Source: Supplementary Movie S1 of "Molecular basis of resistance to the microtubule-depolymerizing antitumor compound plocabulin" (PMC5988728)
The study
The authors use A. nidulans genetics to study plocabulin (PM060184), a drug that binds β-tubulin. They isolate resistant mutants and compare growth, microtubules and mitosis in wild-type and mutant hyphae with and without the drug.

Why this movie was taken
It is the wild-type reference for the drug-shift experiments. Hyphae were grown without drug, then moved to medium with plocabulin (1 µM in the text). GFP-TubA (α-tubulin, green) labels microtubules and mitotic spindles; HhoA-mCherry (histone H1, red) labels chromatin, so nuclei. Two panels are side by side, both wild type: left, "before (control)"; right, "PM060184 25 min (treated)", 25 min apparently being time in the drug. The two panels show different fields. The clock, printed on the right panel, runs from 00:00.000 to 01:58.007 (read as min:s) over 7 frames; whether it also applies to the left panel is not stated. Temperature (27 or 34 °C) and scale are not given for this movie.

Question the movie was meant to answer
How do tubulin and nuclei look and behave over time in wild-type hyphae before and after plocabulin?

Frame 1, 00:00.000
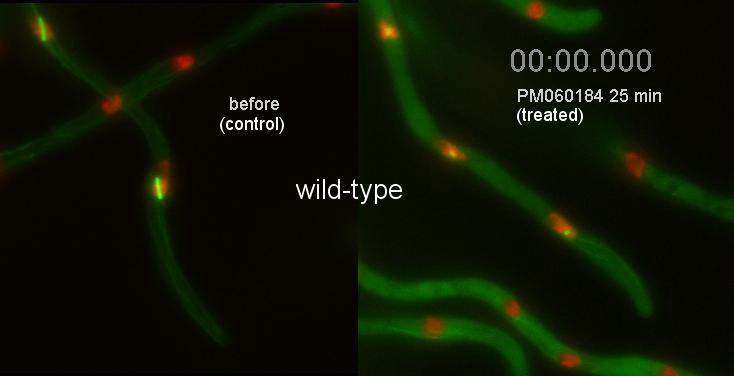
Aspergillus nidulans grows as tip-extending hyphae in which many nuclei share one cytoplasm. In interphase, microtubules run lengthwise as tracks for motors and for positioning nuclei. Known from other work, nuclei in a compartment enter mitosis nearly together, nuclear pores partly open, tubulin enters the nucleus, and spindle pole bodies build a short spindle inside a persisting envelope. Plocabulin binds β-tubulin, so the comparison asks whether drugged hyphae can still maintain these two arrays.

In the untreated field, one hypha is in mitosis: two of its nuclei each carry a compact, straight GFP-TubA bar against HhoA-mCherry chromatin, consistent with parasynchronous division. The crossing hypha appears to be in interphase, with rounded nuclei and faint lengthwise microtubules.

After about 25 min in drug, GFP-TubA is mostly diffuse in the cytoplasm, as expected if much tubulin is unpolymerised, although a few faint streaks near one tip may be surviving microtubules. Three successive nuclei in that hypha hold small tubulin foci or patches but no bar, probably a mitotic attempt with failed spindle assembly. Nuclei in neighbouring hyphae lack these foci and are probably in interphase. The fields differ, so brightness alone cannot measure depolymerisation, and a single frame cannot show arrest.

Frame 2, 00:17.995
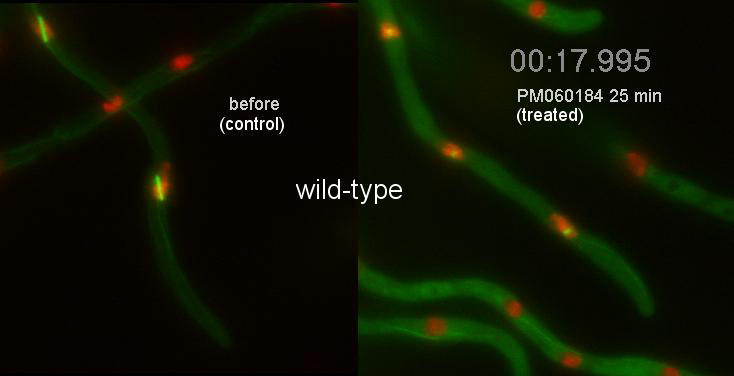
The untreated nuclei keep their spindles. Both GFP-TubA bars stay straight and are at most slightly longer, and chromatin still lies along them with no separation into two masses. That fits a spindle before anaphase, where microtubules exchange subunits while opposing forces hold its length nearly steady. Eighteen seconds is short against a mitosis of several minutes, so this does not indicate a stall.

In drug, the same three nuclei still hold tubulin foci, so these are not momentary flickers. In the nucleus nearest the tip, the focus now looks like a short, stubby patch, but it does not extend into a bar and the chromatin stays in one mass. Tubulin probably still gathers around spindle pole bodies or short microtubule remnants, while plocabulin limits growth; a small tilt or focus shift could also explain the new shape. Faint lengthwise streaks in a neighbouring hypha suggest that cytoplasmic microtubule loss is incomplete. Arrest remains unproven over this interval.

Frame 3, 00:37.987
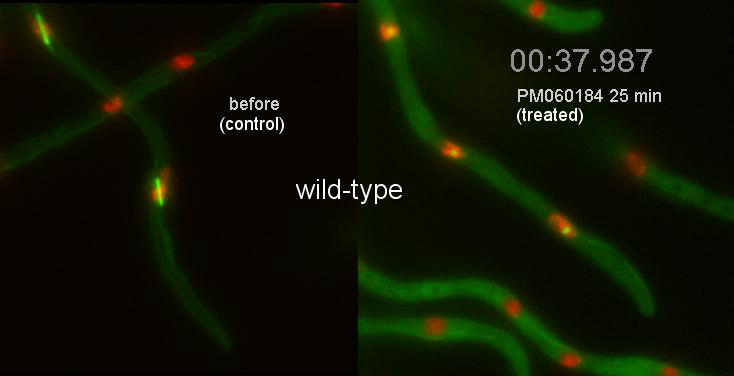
The untreated spindles are lengthening slowly, in step, while staying straight. In the nucleus nearer the tip, the GFP-TubA bar is about a tenth longer, and its partner has gained at least as much. Growth in both nuclei at once makes a tilt into focus a weak explanation. Motors sliding overlapping microtubules, together with plus-end growth, probably push the poles apart. Chromatin has not split into two sets, so this is probably late spindle growth before anaphase. A fainter HhoA-mCherry lobe, which had trailed out behind the nearer spindle's rear end, is now being drawn in toward the main mass. These may be late chromosomes, or an arm of one, still moving onto the spindle, which would be a reason for the nucleus to delay anaphase.

In drug, all three nuclei keep their foci or patches without elongating. The stub near the tip has not grown, which favours blocked spindle extension over delayed assembly, but these 20 seconds cannot exclude a delay. Neighbouring nuclei remain free of foci.

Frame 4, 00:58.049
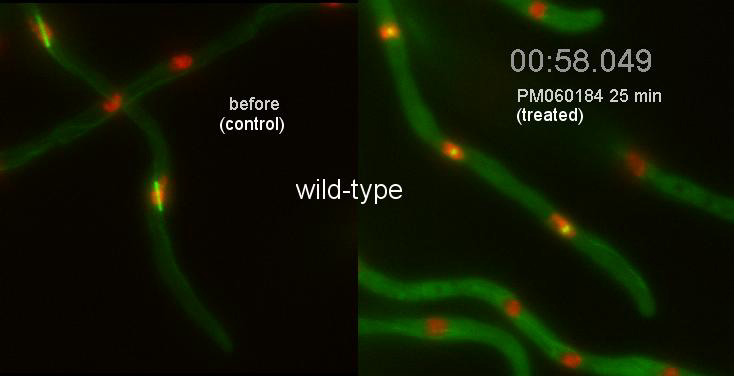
The untreated spindles keep lengthening at about the same slow pace. In the nucleus nearer the tip, the GFP-TubA bar is again about a tenth longer; its tipward end has moved farther than its rear end, so the whole spindle is also shifting toward the tip. Its partner has gained a little too. The trailing HhoA-mCherry lobe has been pulled further in and now lies beside the bar instead of behind it, consistent with chromosomes still gathering onto the spindle. Chromatin has not formed two sets, so anaphase separation is not yet visible. In the crossing interphase hypha the lengthwise microtubules lie in a changed pattern, consistent with a dynamic cytoplasmic array, though a focus change could also alter it.

In drug, the stub in the nucleus nearest the tip is now a broader, brighter patch set further into the chromatin, and the focus in the next nucleus has brightened too. Tubulin therefore seems still able to gather, probably at spindle poles or short microtubule remnants, without producing a growing spindle; a focus change could contribute. Failure to extend has now persisted for nearly a minute, strengthening the case for blocked spindle assembly, but not yet proving mitotic arrest.

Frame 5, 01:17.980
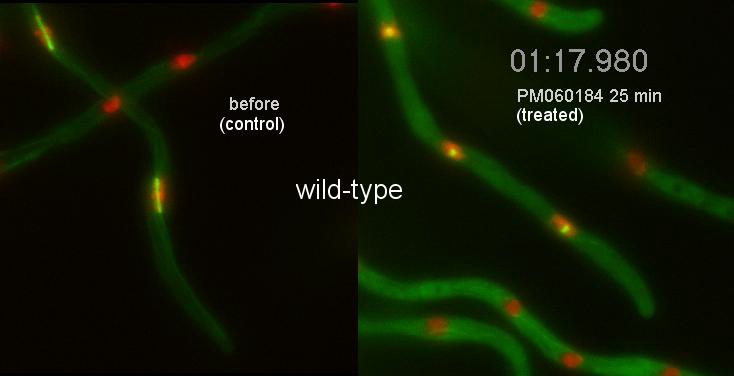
The untreated nuclei appear to be starting anaphase. Both spindles have continued to elongate together: the GFP-TubA bar in the nucleus nearer the tip is 15-20% longer, its fastest gain so far, and its partner is about a tenth longer, mainly tipward. The HhoA-mCherry chromatin has changed with them. Around the nearer spindle it is no longer one mass at the middle but is stretched along the bar, with a shoulder near the tipward pole; in the partner, small shoulders have appeared near both poles. The trailing lobe has merged in, so the last chromosomes may have joined the spindle shortly before. Some chromatids are therefore probably already moving poleward, although most chromatin still lies between the poles and no gap has opened. The same change in two nuclei fits a shared mitotic state in common cytoplasm.

In drug, the tubulin in all three nuclei remains compact. The patch nearest the tip is again a short stub, so it keeps changing shape without lasting growth. That contrast fits plocabulin limiting the polymerisation needed to build and extend a spindle.

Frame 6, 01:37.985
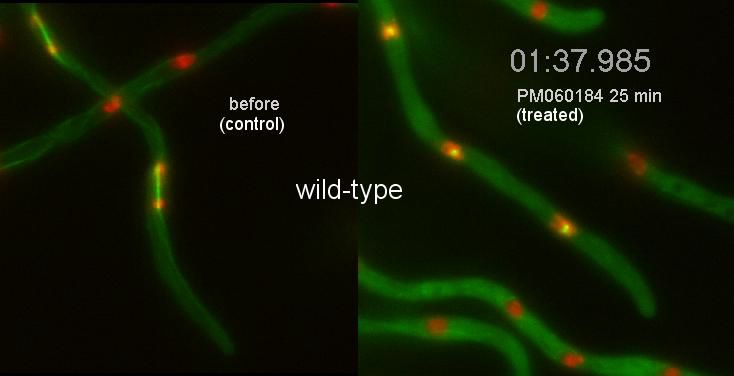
The untreated nuclei have separated their chromosomes. In the nucleus nearer the tip, the stretched HhoA-mCherry chromatin has resolved into two compact sets, one at each spindle end, and the GFP-TubA bar is about a third longer, with a thin shaft spanning the gap. Its partner has done the same within these 20 seconds, so a shared cytoplasmic signal probably triggered both; known from other work, APC/C activation leads separase to cut the cohesin holding sister chromatids. Chromatin so close to the poles suggests that kinetochore microtubules have shortened (anaphase A) while sliding in the midzone lengthens the spindle (anaphase B). The stretched chromatin 20 seconds earlier was therefore probably the start of this poleward movement, and the slower elongation before it late pre-anaphase growth. Nuclei in the crossing hypha stay undivided, so the trigger was not shared between hyphae.

In drug, all three nuclei keep compact tubulin foci, with neither bars nor separated chromatin. Without a bipolar spindle, unattached kinetochores probably hold the checkpoint on, but the movie does not test this.

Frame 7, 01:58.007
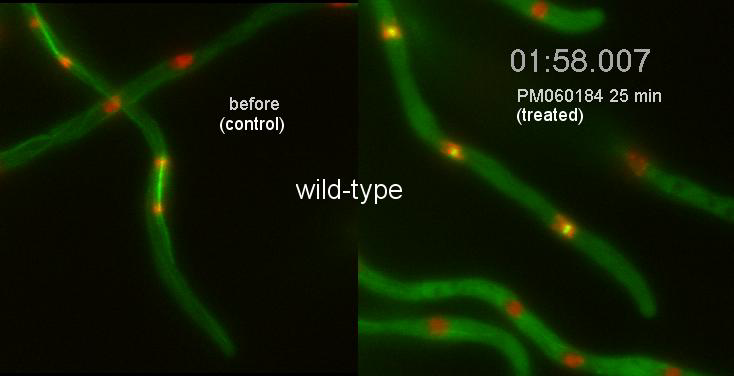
The untreated nuclei are now in rapid anaphase B, with spindle elongation carrying their chromosome sets apart. In each nucleus the gap between the two compact HhoA-mCherry sets grew by about a third in 20 seconds. In the nucleus nearer the tip both sets moved outward; in its partner, mainly the tipward set moved, and that longer spindle now bends with the hypha. The chromatin sets stay at the spindle ends while a thin, bright GFP-TubA shaft lengthens between them. Midzone sliding and microtubule growth are therefore probably doing most of the work, perhaps helped by cytoplasmic microtubules pulling on the poles. Cytoplasmic microtubules in the undivided crossing hypha have shifted, so its interphase array remains dynamic.

In drug, the three nuclei still hold compact tubulin foci and undivided chromatin. Over two minutes the foci have become roughly a tenth to a fifth brighter relative to nearby cytoplasm, yet none has extended. Tubulin thus probably goes on collecting at sites that cannot build a spindle, although focus could add to the gain. This supports blocked spindle assembly; a lasting checkpoint arrest would need longer imaging or a checkpoint mutant to establish.

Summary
Nuclei in an *A. nidulans* hypha share one cytoplasm and can divide almost together, each on its own microtubule spindle. In the untreated hypha, two nuclei began (00:00) with short, straight GFP-TubA bars beside unsplit HhoA-mCherry chromatin. The bars lengthened slowly and steadily, by about half in all by 01:18, while a trailing chromatin lobe in one nucleus was drawn in. At 01:18 chromatin was stretching toward the poles, probably the onset of anaphase. By 01:38 both nuclei had separated chromatin at the spindle ends with a tubulin shaft between. By 01:58 the gap in each had grown by about another third, probably through midzone sliding and microtubule growth. The crossing hypha stayed in interphase, its nuclei undivided and its lengthwise microtubules shifting.

After about 25 min in plocabulin, cytoplasmic tubulin was mostly diffuse, with a few faint streaks. Three nuclei in one hypha held compact tubulin foci throughout the two minutes. The foci brightened slightly and one changed shape, but none grew into a lasting bar and no chromatin separated. This fits a mitotic attempt in which tubulin gathers, but polymerisation cannot build a working spindle. In other work plocabulin inhibits microtubule assembly by binding β-tubulin at the maytansine site (PMC9860935).

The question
The movie answers the question partly. The normal behaviour is clear: pre-anaphase spindles at 00:00 to 00:58, first stretching of chromatin at 01:18, separated sets at 01:38, and spindle elongation at 01:58. In drug, every frame shows mostly diffuse cytoplasmic tubulin and three nuclei with compact foci and undivided chromatin. This supports impaired microtubule assembly and failed spindle formation.

It does not establish lasting mitotic arrest, because two minutes is short and the untreated nuclei themselves remained unsplit for over a minute. The fields differ, so no hypha is followed from before to after drug, and it is not stated whether the clock applies to the control. Few hyphae are shown, and checkpoint activity is not tested.

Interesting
1. The untreated mitotic hypha's tip advances by about 0.7 of a hyphal width, while the drugged mitotic hypha's tip moves less than a tenth of one. In other work tip extension continues at normal rates through mitosis (PMC3691152), and hyphae without microtubules fail to extend far (PMC3237463), so microtubule loss may slow delivery of growth materials. Confidence in the difference is moderate, in the cause low: a drugged class F mutant hypha in the companion movie also barely advances in a minute, although most of its spindles work. Following the same tips before and after drug, with a vesicle marker, would test it.

2. A lengthwise tubulin streak tipward of the nearer untreated spindle is present from the first frames, looks weaker around 01:18 to 01:38, and is clear again at 01:58. Some cytoplasmic microtubules may therefore persist through early mitosis, with others, possibly astral, regrowing in anaphase and pulling on the pole. Confidence is low, because focus and overall brightness change. Z-stacks with a plus-end marker, and laser cutting of the streak or midzone, would test it.

3. The tubulin foci in the drugged nuclei become slightly brighter without becoming smaller or longer. Spindle poles may have failed to separate, or a short spindle may have collapsed before filming: in the companion movie, one nucleus of a drugged class F mutant shrinks from a short bar to a focus while the others in that hypha divide. Confidence is high for lasting foci, low for their origin. A spindle-pole marker, earlier imaging after drug addition, and drug washout would distinguish these.

